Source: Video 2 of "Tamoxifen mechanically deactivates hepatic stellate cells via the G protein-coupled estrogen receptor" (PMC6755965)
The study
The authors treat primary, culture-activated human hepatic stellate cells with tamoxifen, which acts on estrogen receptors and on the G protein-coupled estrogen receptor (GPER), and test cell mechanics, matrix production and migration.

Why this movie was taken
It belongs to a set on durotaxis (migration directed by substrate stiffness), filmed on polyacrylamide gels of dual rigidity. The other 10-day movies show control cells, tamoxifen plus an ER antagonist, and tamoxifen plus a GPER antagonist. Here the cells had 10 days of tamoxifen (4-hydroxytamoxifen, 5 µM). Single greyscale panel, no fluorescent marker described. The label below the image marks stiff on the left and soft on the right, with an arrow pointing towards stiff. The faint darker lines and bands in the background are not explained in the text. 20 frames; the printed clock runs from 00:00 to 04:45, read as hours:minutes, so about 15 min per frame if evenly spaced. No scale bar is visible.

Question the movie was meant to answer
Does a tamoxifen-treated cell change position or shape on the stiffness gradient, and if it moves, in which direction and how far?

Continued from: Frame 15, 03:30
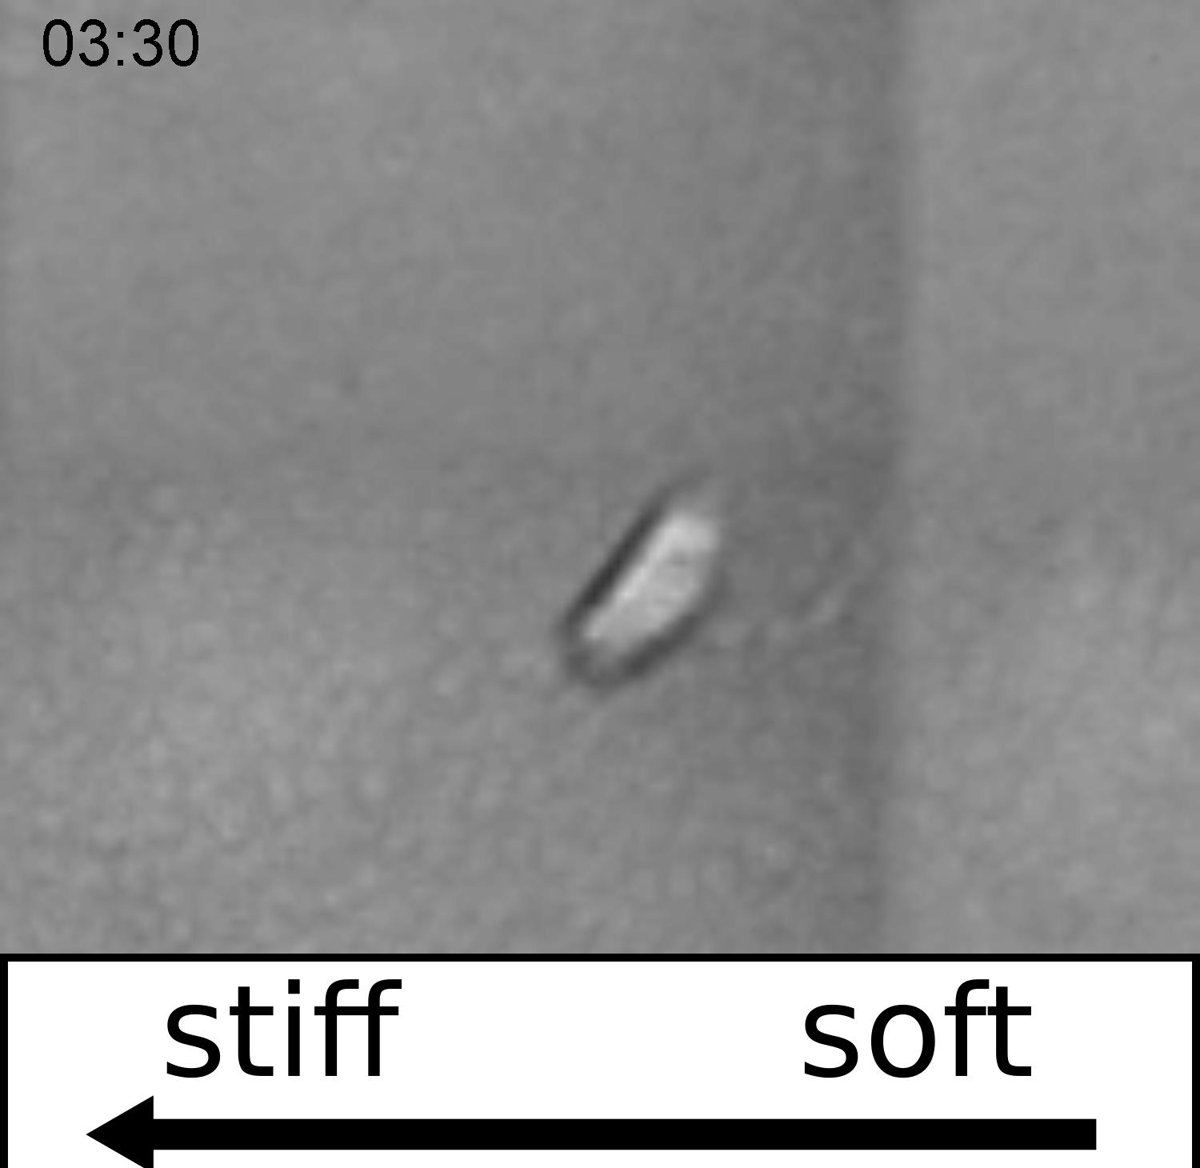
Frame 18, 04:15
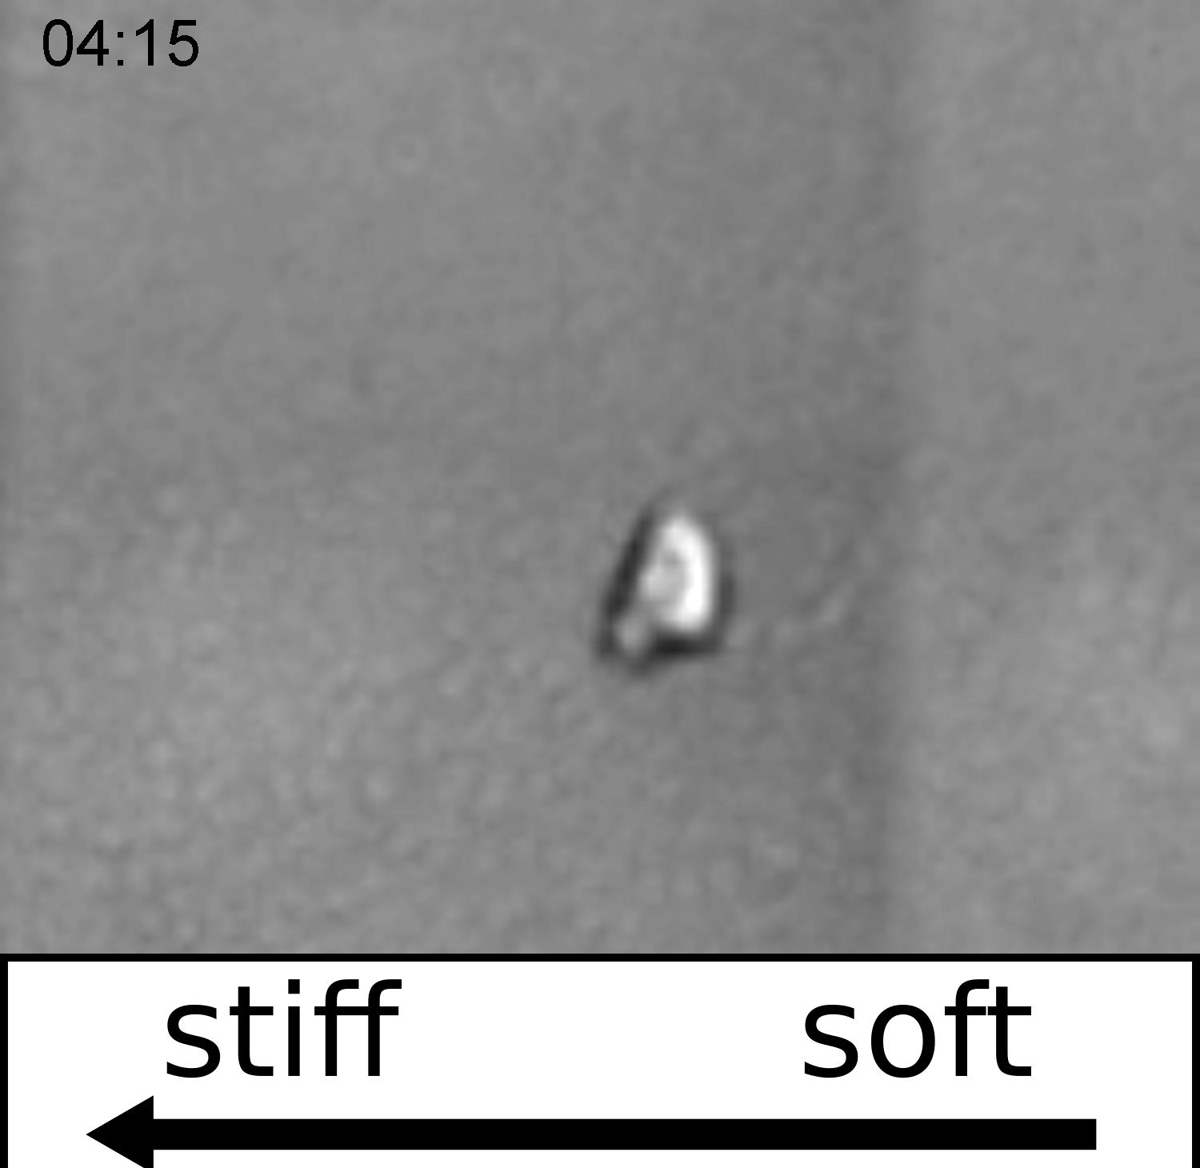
The cell loses its hold at one end and then the other, so it lurches toward its stiff-facing base and springs back. From 03:30 to 04:00 the soft-facing tip is drawn in while the basal end holds or pushes slightly outward, across the gradient. The centre thereby shifts toward stiffness by about a fifth of the starting body width, and further across the gradient. This is the movie's nearest approach to a durotactic step: a rear let go, but no stable front formed. By 04:15 the stiff-facing end has withdrawn instead, the soft-facing flank has moved back outward, and the centre lies slightly nearer soft than at 03:30. The body is now about a fifth shorter and its long axis lies more nearly across the gradient.

Cortical myosin probably pulls weak adhesions loose at each end in turn. The brighter body and thicker dark rim suggest the cell stands taller as its footprint shrinks. By 04:15 a small lobe sits at the withdrawn corner, perhaps a bleb or gathered membrane. Partial detachment, mitotic rounding or failing health remain possible; there is no division or widespread blebbing.

The faint edge toward soft remains still throughout.

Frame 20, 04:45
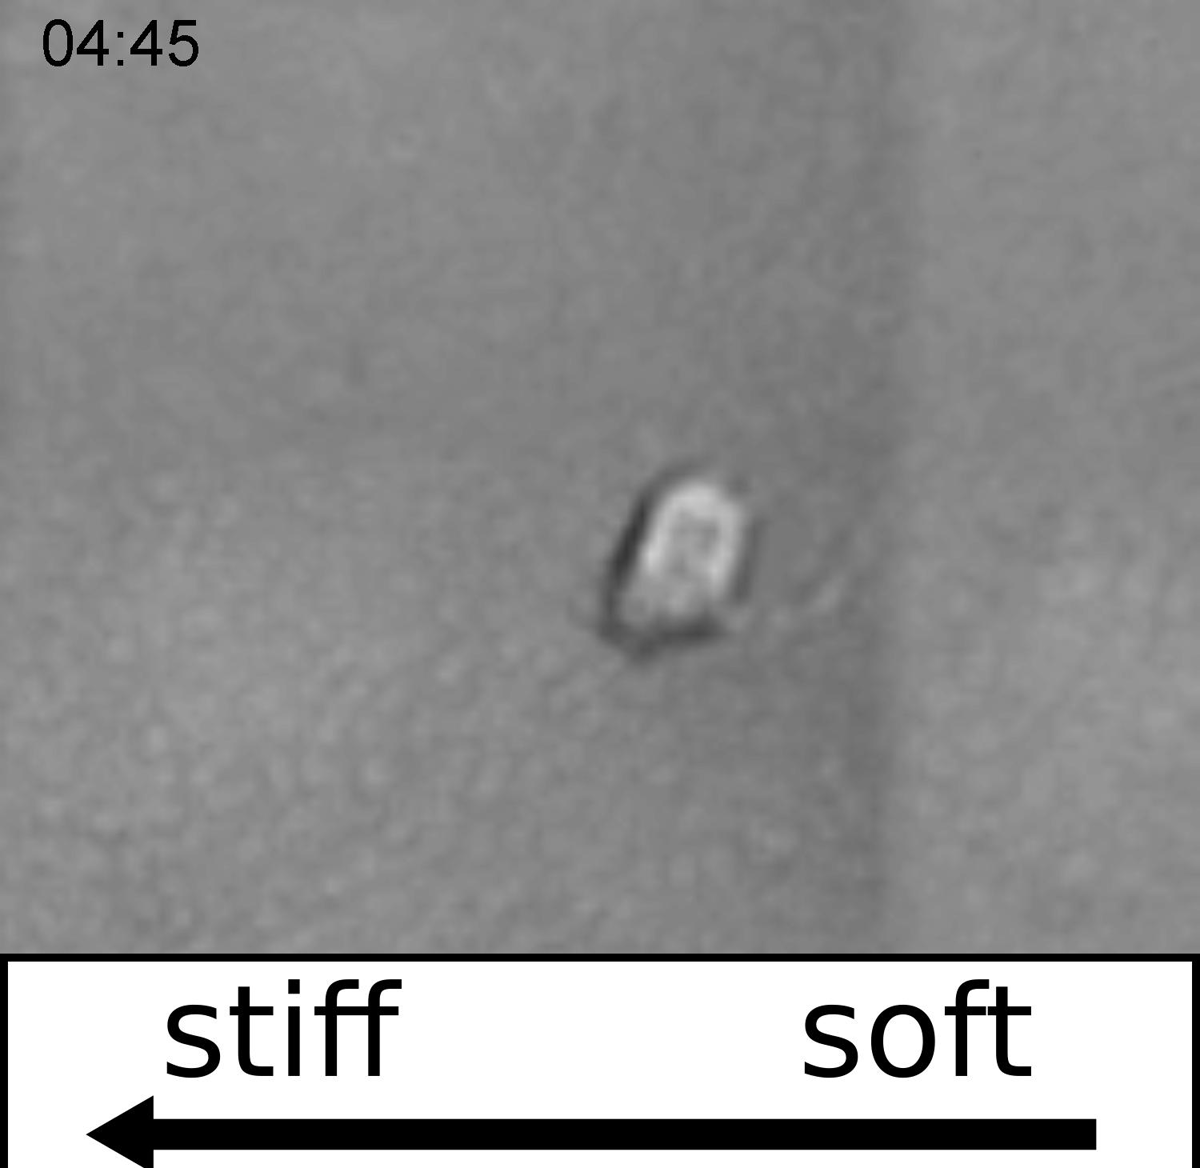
The cell partly reverses its contraction and spreads again, but toward soft rather than stiff. At 04:30 the shortened body has opened into a broader, four-cornered shape, and by 04:45 it is a rounded block about half as large again in area as at 04:15. Relative to the gel texture, its soft-facing flank has moved outward by roughly a third of the starting body width and the end away from the basal corners by about half as much, while the stiff-facing basal corner stays put. The body also loses brightness, fitting a cell that flattens as it widens, although focus could contribute. Relaxed cortical tension or renewed actin-driven spreading could explain this. The small lobe is still present at 04:30 but no longer distinct at 04:45, so it was probably membrane taken back into the body. Progressive detachment, mitotic rounding and failing health, raised at 04:15, now look less likely.

Over 4 h 45 min the cell changes shape repeatedly but makes no net advance toward stiffness; its centre ends a little over half a starting body width toward soft. That fits impaired durotaxis, but one cell cannot attribute it to tamoxifen, ER or GPER.

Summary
An activated hepatic stellate cell normally moves by protruding, gripping through integrin adhesions and pulling with actomyosin; in other work, firmer grip on stiff gel biases this cycle into durotaxis, and pancreatic stellate cells lose durotaxis when FAK or myosin II is blocked (PMC5451433). This tamoxifen-treated cell remodels its shape but never completes a crawling cycle. It starts compact and lumpy (00:00), raises a brief point toward stiff (00:15) and smooths into an oval by 01:30. From 01:45 to 02:45 it becomes a teardrop, then a straight-edged kite, probably because cortical tension pulls between a few adhesions. It gives up its soft-facing basal corner by 03:00 and narrows to an oblique rod by 03:30. Its soft-facing tip draws in by 04:00, so the body lurches toward stiff; by 04:15 the stiff-facing end has withdrawn instead, and the cell widens again toward soft by 04:45. Contraction and local attachment thus appear to persist, while stable protrusion and a lasting front do not. The molecules are inferred, since nothing is labelled.

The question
The cell changes shape repeatedly but does not migrate toward stiffness. Measured against gel texture, its centre ends a little over half of its starting body width toward soft. It gets there in two parts: about a third of a width by 02:00, then no net change until 03:30, and the rest by 04:45, after a brief return toward stiff at 04:00. Part of this is change of shape rather than travel. Without a scale bar I cannot give micrometres.

The companion 10-day movies, one cell each, behave differently. The control cell and the cell given tamoxifen plus GPER antagonist form lamellae or long processes and advance well over a body width toward stiff; the cell given tamoxifen plus ER antagonist stays rounded and nearly in place. That pattern fits an effect of tamoxifen that runs through GPER rather than ER, but single cells cannot establish it. In related work, 10 days of 5 µM tamoxifen reduced force generation and mechanosensing in pancreatic stellate cells through GPER (PMC6322386). The stiffness boundary is unmarked here, so the cell may also sit where the gradient is shallow.

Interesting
First, the cell forms straight edges and corners (02:30–02:45), then loses its hold on both sides in turn. Its adhesions may form but fail to mature under load. I am moderately confident about anchored corners, less about maturation. Live paxillin imaging with traction force microscopy would test this.

Second, the cell's visible area falls by more than a third from 02:45 to 04:15, then recovers most of that within 30 minutes. In the middle, around 04:00, the body lurches toward stiff by about a fifth of a width and springs back. This could be a pulse of myosin contraction that breaks adhesions at one end and then the other, followed by relaxation or actin-driven spreading. The shape change is fairly certain, the mechanism is not. A RhoA activity sensor, myosin light chain imaging and ROCK inhibition would help, with faster frames and z-stacks to exclude focus effects.

Third, a faint curved edge beyond the soft-facing side stays fixed to the gel throughout, and the texture it encloses is as unchanging as bare gel wherever the cell does not cover it. A lamella would be expected to rearrange over hours, as the fringe around the GPER-antagonist cell does, so a gel wrinkle or deposited matrix is more likely. A membrane dye, fibronectin staining and fluorescent beads in the gel would separate these.

